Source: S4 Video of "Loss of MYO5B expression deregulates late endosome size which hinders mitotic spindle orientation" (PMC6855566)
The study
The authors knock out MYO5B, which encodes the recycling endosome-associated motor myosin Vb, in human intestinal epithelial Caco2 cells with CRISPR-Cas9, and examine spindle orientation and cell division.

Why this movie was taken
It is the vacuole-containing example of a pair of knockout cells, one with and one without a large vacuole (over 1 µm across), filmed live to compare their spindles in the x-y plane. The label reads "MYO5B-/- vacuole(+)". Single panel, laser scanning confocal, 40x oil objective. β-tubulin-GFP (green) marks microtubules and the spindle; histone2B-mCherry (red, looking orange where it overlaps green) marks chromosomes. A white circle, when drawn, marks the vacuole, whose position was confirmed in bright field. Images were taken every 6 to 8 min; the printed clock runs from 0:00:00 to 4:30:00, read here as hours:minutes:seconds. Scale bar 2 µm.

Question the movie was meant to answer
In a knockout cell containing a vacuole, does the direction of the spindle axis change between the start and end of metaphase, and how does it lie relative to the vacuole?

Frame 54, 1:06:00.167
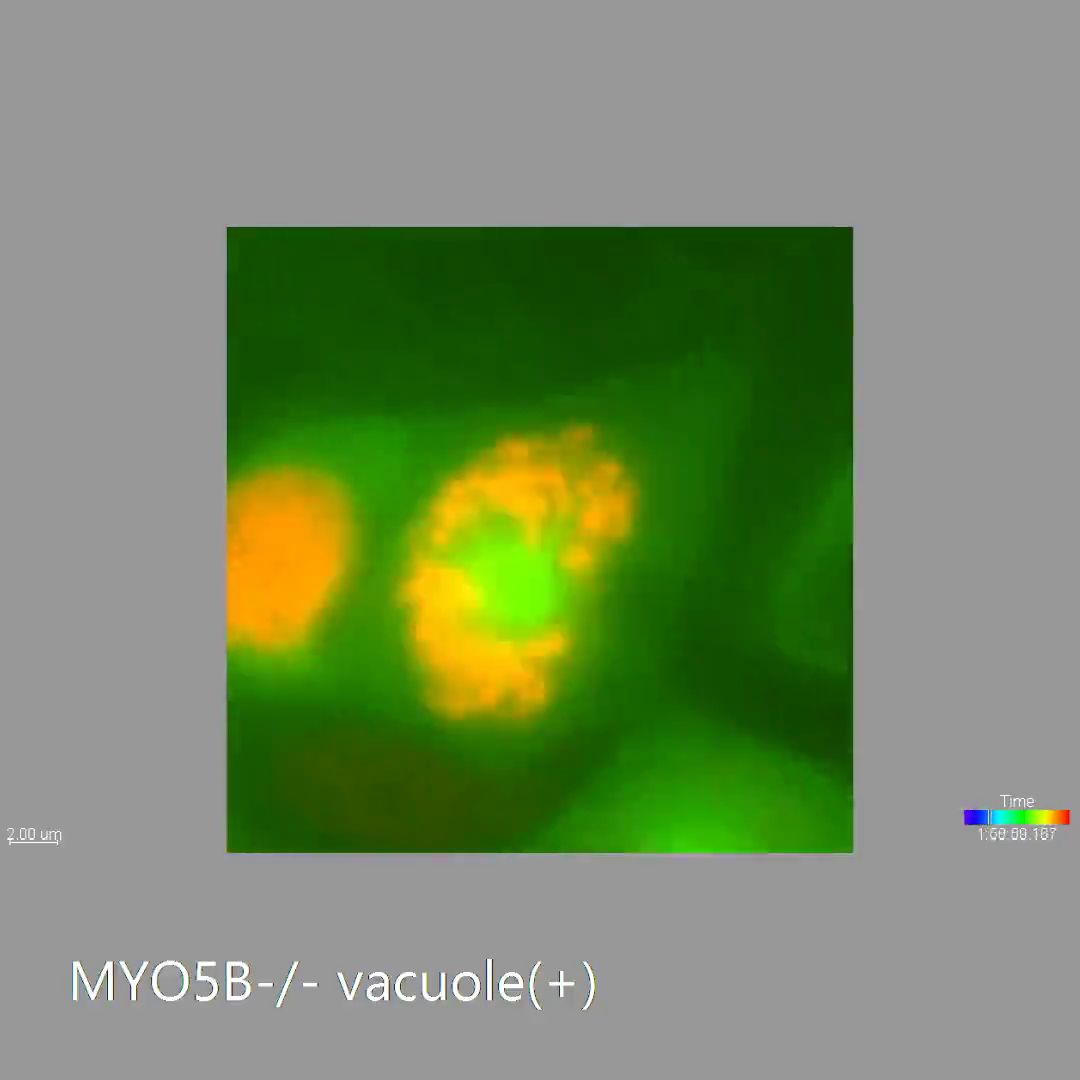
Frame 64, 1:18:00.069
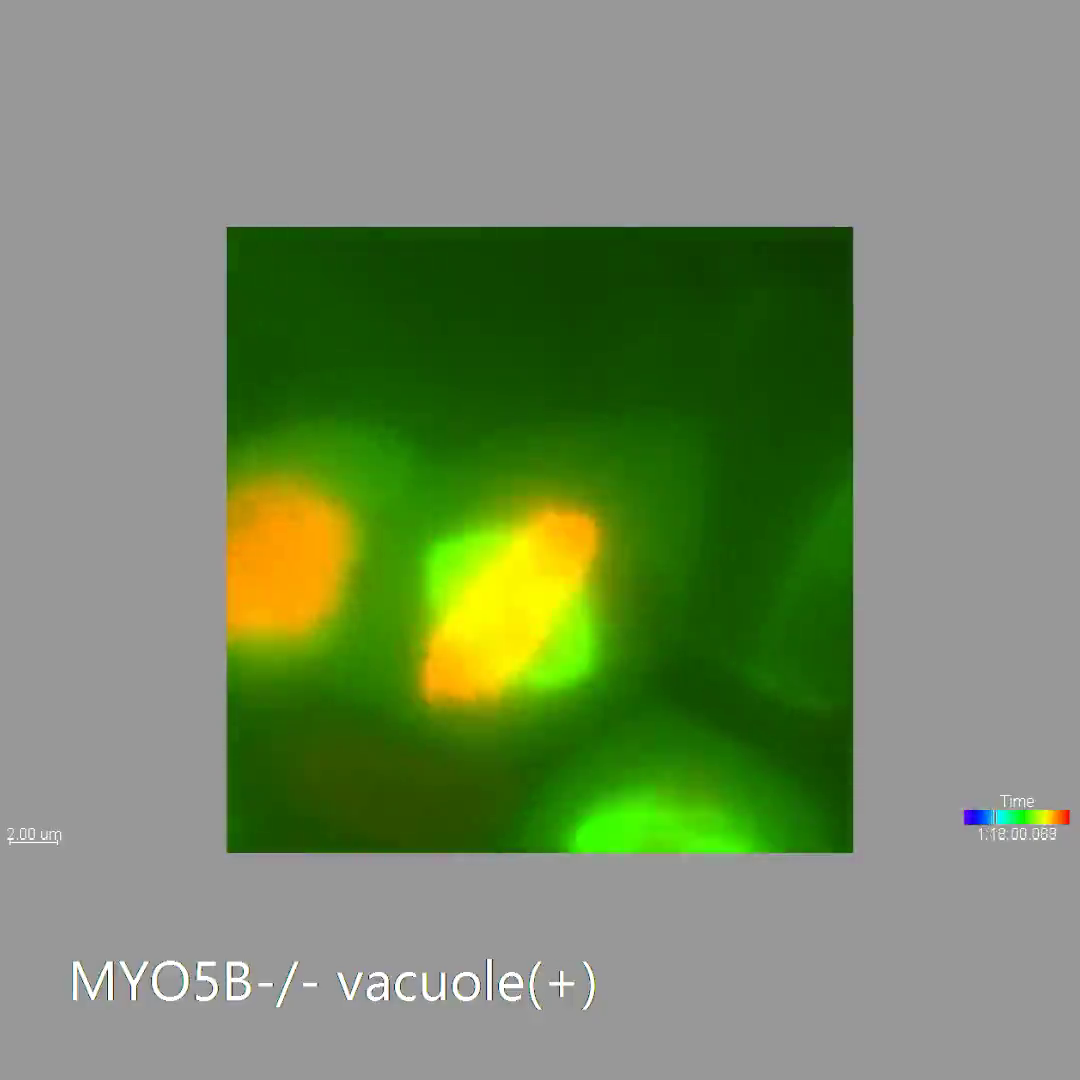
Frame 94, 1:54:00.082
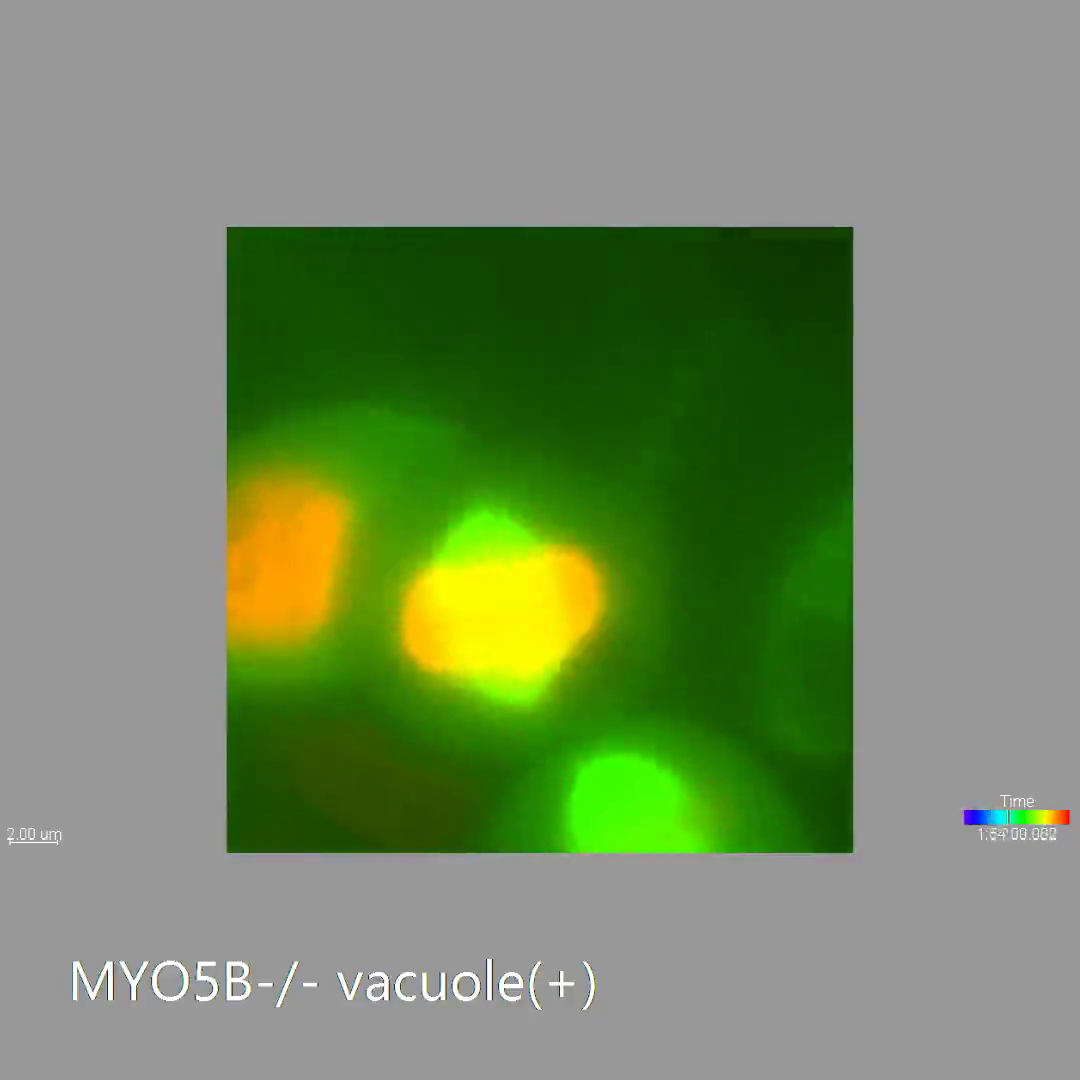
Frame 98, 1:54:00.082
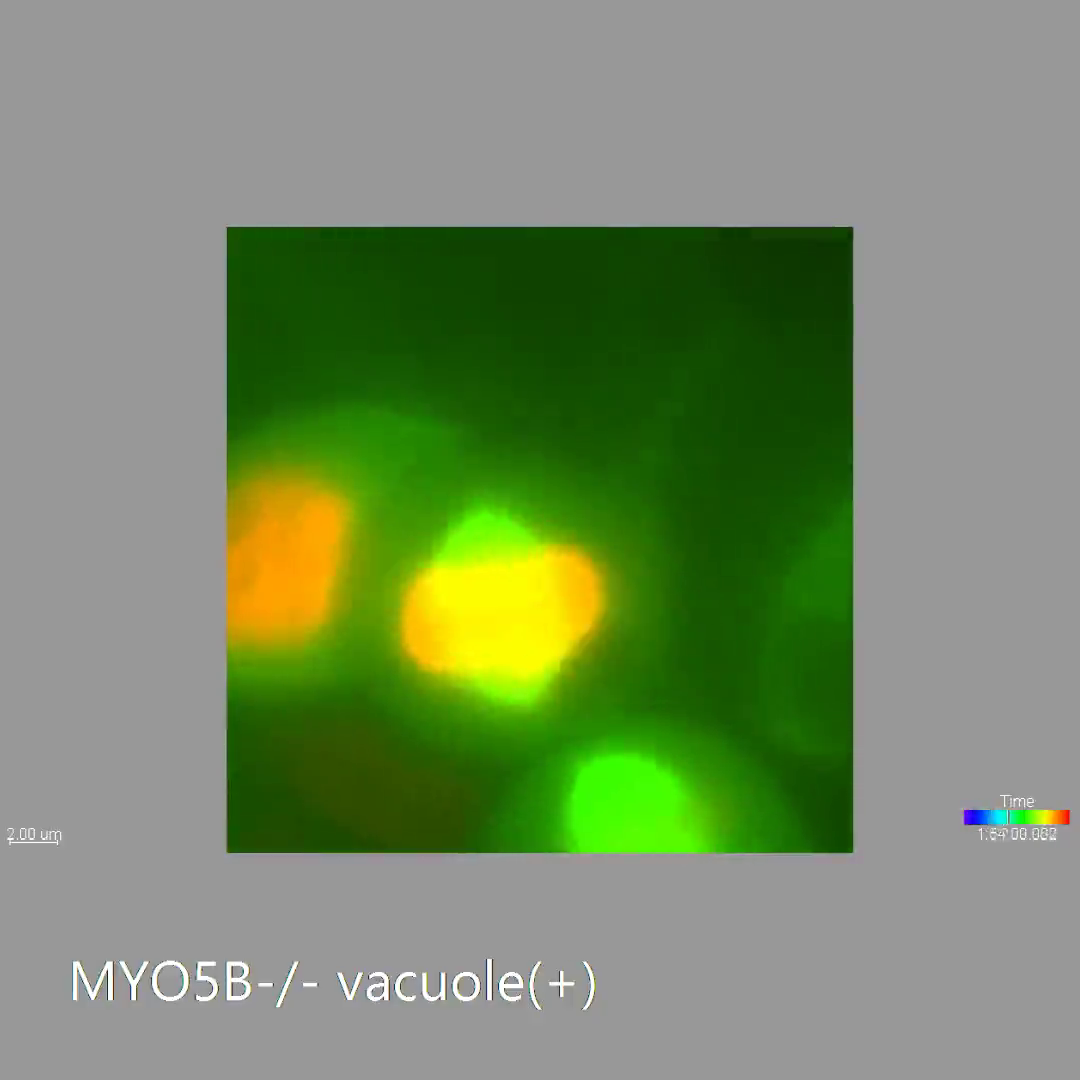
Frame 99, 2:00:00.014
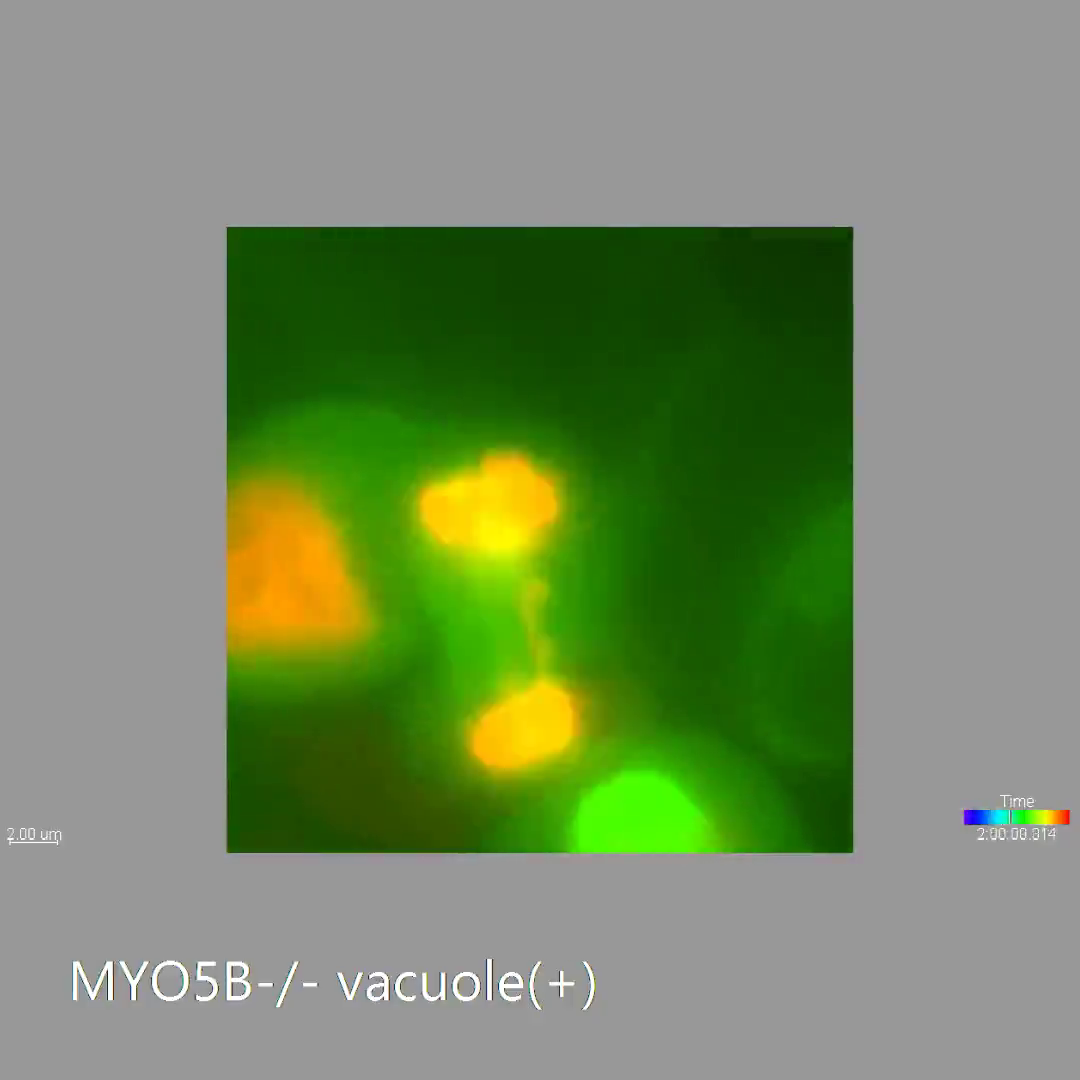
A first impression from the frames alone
Large spindle swing that overshoots and reverses, possibly as rotation of the whole cell with its vacuole. Seen: plate and poles turn together by roughly 60° from 1:18 to 1:36, then come back by about 20° before anaphase, which follows the returned axis. The vacuole's bearing from the cell centre, seen before and after mitosis, shifts in the same sense as the net spindle turn. Inference: if the vacuole travelled with the spindle, the angle between them could have stayed nearly constant while the rounded cell turned in its neighbourhood. That differs from a spindle steered inside a fixed cortex. Overshoot and return also fit weak or competing cortical pulling. The vacuole is not resolved during metaphase, so these readings cannot be separated here.

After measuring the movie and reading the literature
Spindle overshoots, then turns back before dividing
In one gut cell lacking myosin Vb and carrying a large vacuole, the division spindle turned about 60 degrees and swung back about 20 degrees before the chromosomes separated, while a corner of the cell outline hardly moved, so the spindle probably turned inside the cell rather than the whole cell turning.

A spindle can change direction by turning within the cell, or because the rounded cell turns and carries everything with it. The first reader saw a large swing with a return and offered the second as a possibility.

The swing is real in this one cell. From clock 1:18 to 1:42 the chromosome plate turns 62° clockwise, then 21° back by 1:54, and anaphase follows the returned axis. Seven images carry this. Pole-to-pole length hardly changes, so tilt is not the main cause. The last image has a widened plate, so part of the return could be tilt, although the anaphase axis supports it.

Whole-cell rotation is not supported. There is no cortex label, but the outline has a tapering upper-right corner. While the plate turned 37° from 1:18 to 1:30, the corner moved by under about 12°, and not measurably clockwise from a fixed centre; artificially rotated images confirm that the measurement detects rotation. After 1:36 the cell is too round to use, so the return phase has no landmark. The paper's Fig 4A shows this same cell with vacuole circles during metaphase. By eye, with about 5° error, the angle between vacuole and nearer pole grows from about 36° to 70°, where shared rotation would keep it constant. In S5 the vacuole shifts about 8° against a 40-50° spindle turn. Against my reading, the vacuole here moved about 20° in the spindle's sense. Edge retraction could do that, but partial co-rotation remains possible, about 20%.

The return does not clearly repeat. S5 is equivocal: a 22° return by a clipped segregation axis, none by the lower daughter plate. Vacuole-free S3, wild-type S1 and vacuole-unmarked knockout S2 lack it, though S3 wobbles by up to 9° and S2 turned 36°. S6 was not scorable. One clear case in five scored cells cannot tie overshoot to vacuoles.

The paper reports net rotation, also relative to the vacuole, not the path. Fig 4A omits the 40, 48 and 64 min images holding the furthest point and final axis, and draws the end line one image early: 50° by my angles against 40°. Figs 2, S4 and S5 plot no angle over time.

Spindle rocking with large in-plane movement is known, including in a fifth of control HeLa cells. Two closely related tracking papers could not be opened. I infer, without testing a mechanism, ordinary noisy spindle orientation inside a nearly stationary outline. Fast 3D imaging with cortex and vacuole labels would decide.

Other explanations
(a) Whole cell turns with its vacuole at constant angle: about 5%. For: same-sense vacuole shift. Against: corner test with positive control, growing pole-vacuole angle, S5 opposite. (b) Partial co-rotation, cytoplasm and vacuole turning about 20° with the spindle: about 20%. For: Fig 4A bearings and small corner drift. Against: S5 opposite; edge retraction and hand-placed circles explain it. (c) As a cause of turning and return inside the cell, vacuole pushes a pole and the spindle recoils: about 20%. For: pole moves away from vacuole. Against: the return brings the lower pole back toward the vacuole's side; clear in 1 vacuole cell only; vacuole-unmarked S2 turned 36° too. (d) Projection of a tilting spindle: about 5% for the main swing; may add to the last image. (e) Drift or frame rotation: excluded for the swing, since the outline corner stays; a few degrees may come from centre drift.

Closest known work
Nearest opened: PMC6855566, same cell, net rotation and rotation relative to vacuole; lacks the reversal and outline test. PMC4619738 (opened by passage), BAG3-HSPB8 in HeLa: spindle rocking, large x-y movements and z rotations after depletion, with aberrant rocking in about 20% of control cells at about 1.5 min intervals; same kind of movement, other cause, no vacuole. PMC6597755 (opened by passage), MARK2: interphase shape biases spindle rotation and retraction fibres keep shape memory; no overshoot in the passages read. PMC3865054 and PMC4601064 (Corrigan, spindle tracking and noisy spindle dynamics): tried, not in the open collection, so a prior report of reversal there cannot be excluded. PMC4444851: abstract only. Left as new: only the angle-time path of this one cell.

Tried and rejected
Finding the vacuole as a dark hole in green during metaphase: hidden by glare. Dark-minimum tracking before mitosis jumped between features. Green moments failed because the spindle is nearly square. Corner at contour levels 75-85 ran into the right-hand neighbour and was dropped. With a fixed 0-90° window the corner control fails at 40° because the corner leaves the window and the search finds another edge; the moving window finds it, but its window was shifted by the known angle. First circle search caught the frame border (redone in 29). Clock crops in checks missed the clock. The S5 return, first counted as a repeat, is downgraded after a check. The fibre trace was noisy and is now supporting evidence only.

